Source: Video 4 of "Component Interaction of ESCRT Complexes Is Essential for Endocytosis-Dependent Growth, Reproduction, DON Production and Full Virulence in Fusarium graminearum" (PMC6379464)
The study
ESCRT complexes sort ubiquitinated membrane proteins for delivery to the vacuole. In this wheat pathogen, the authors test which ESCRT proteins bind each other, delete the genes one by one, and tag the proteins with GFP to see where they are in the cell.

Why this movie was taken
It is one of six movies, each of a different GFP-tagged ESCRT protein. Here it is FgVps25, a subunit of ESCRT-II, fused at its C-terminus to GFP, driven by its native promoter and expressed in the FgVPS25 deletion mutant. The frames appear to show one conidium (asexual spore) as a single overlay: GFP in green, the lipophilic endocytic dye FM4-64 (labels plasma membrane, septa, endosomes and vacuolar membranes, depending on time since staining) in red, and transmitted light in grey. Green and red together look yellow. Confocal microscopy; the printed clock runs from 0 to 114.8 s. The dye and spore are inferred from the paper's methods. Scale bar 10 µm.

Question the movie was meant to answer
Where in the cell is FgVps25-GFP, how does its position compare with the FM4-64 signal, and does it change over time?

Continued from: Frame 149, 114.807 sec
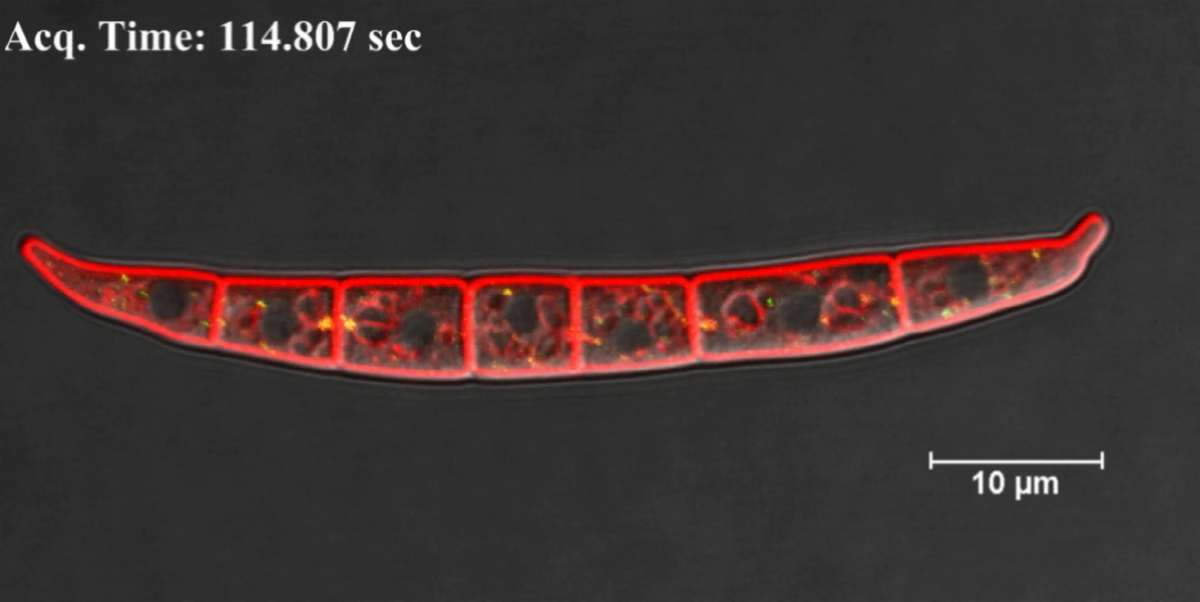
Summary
In yeast, ESCRT-II helps start ESCRT-III assembly on endosomes, so that ubiquitinated membrane proteins are packed into internal vesicles and degraded in the vacuole. FgVps25-GFP marks where this step could be staged in each of the conidium's seven compartments. FM4-64 marks the plasma membrane, septa, small endosome-like bodies and vacuole rims throughout.

From 0 to 114.8 s, FgVps25 stays in about 40 detectable puncta per image. A dye-positive cluster beside the second septum lasts the whole movie, dimming at about 61, 73 and 92 s and recovering at the next image each time. A group inside the fifth septum also spreads and regathers, often out of step; at 72.7 s it is at its most extensive while the other is at its weakest. A punctum at the nucleus-facing edge of the sixth compartment's paired vacuoles also lasts throughout. Other sites are temporary: the fourth compartment's lower cortex is occupied from about 8 to 65 s, then nearly empties before weaker signal returns, and a dye-positive group facing the second septum in the third compartment flares at 103.3 and 114.8 s. The large vacuoles show no clear fusion. These changes fit small endosomes clustering and dispersing, with focus shifts or ESCRT-II turnover possibly contributing.

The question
FgVps25 lies in cytoplasmic puncta in all compartments, often near septa, cortex or vacuoles. About 86% of puncta sit where FM4-64 is locally raised, against about 39% for the same pattern displaced, so the association is well above chance. Some puncta still carry little dye, and many dye-marked membranes lack FgVps25. It does not outline the plasma membrane or vacuole rims. The overall pattern is stable while individual puncta change: 55% of places are still occupied after 3.8 s, 32% after 19 s and 14% after 77 s, against about 5% by chance.

The movie answers clearly that the distribution is punctate and dynamic, and partly where it is. The frames at 0, 19.1, 49.8 and 114.8 s show overlap beside the second septum; those at 91.8 and 114.8 s show dye-poor puncta. Endosomal identity is well supported but not proved, because tracks, a specific endosome marker and separate channels are missing. In Aspergillus, bright static bodies carrying ESCRT-III components are taken as late endosomes and faint, long-range movers as early ones (PMC2884189); the lasting sites here are probably the former.

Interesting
First, lasting or recurrent groups lie near the middle of the second, fifth and sixth septa, where septal pores are expected. At 103.3 and 114.8 s, groups face each other across the second septum. Endosomes may be tethered near pores. The positions are fairly certain, tethering is a guess; a pore or Woronin body marker, with microtubule or actin inhibitors, would test it.

Second, dye-poor puncta can be long-lived. One stays below the third compartment's vacuoles from 46 to 69 s, and one stays beside the sixth compartment's round vacuole from 91.8 to 114.8 s, lying on the rim shared with its small neighbour from 95.7 to 103.3 s. These could be endosomes that FM4-64 has barely reached, or assemblies off dyed membrane. I am fairly sure that channel delay does not explain them. Simultaneous two-channel imaging, a dye time course, and Rab5, Rab7 and Vps36 markers would help.

Third, the punctum at the paired vacuoles' nucleus-facing edge stays for the whole movie, brightest from about 54 to 77 s, without visible fusion. It might be a docked endosome awaiting fusion, or a standing contact at the vacuole junction; confidence is low. Fast 3D imaging with a vacuole marker, in normal and Rab7- or HOPS-deficient cells, could test this.

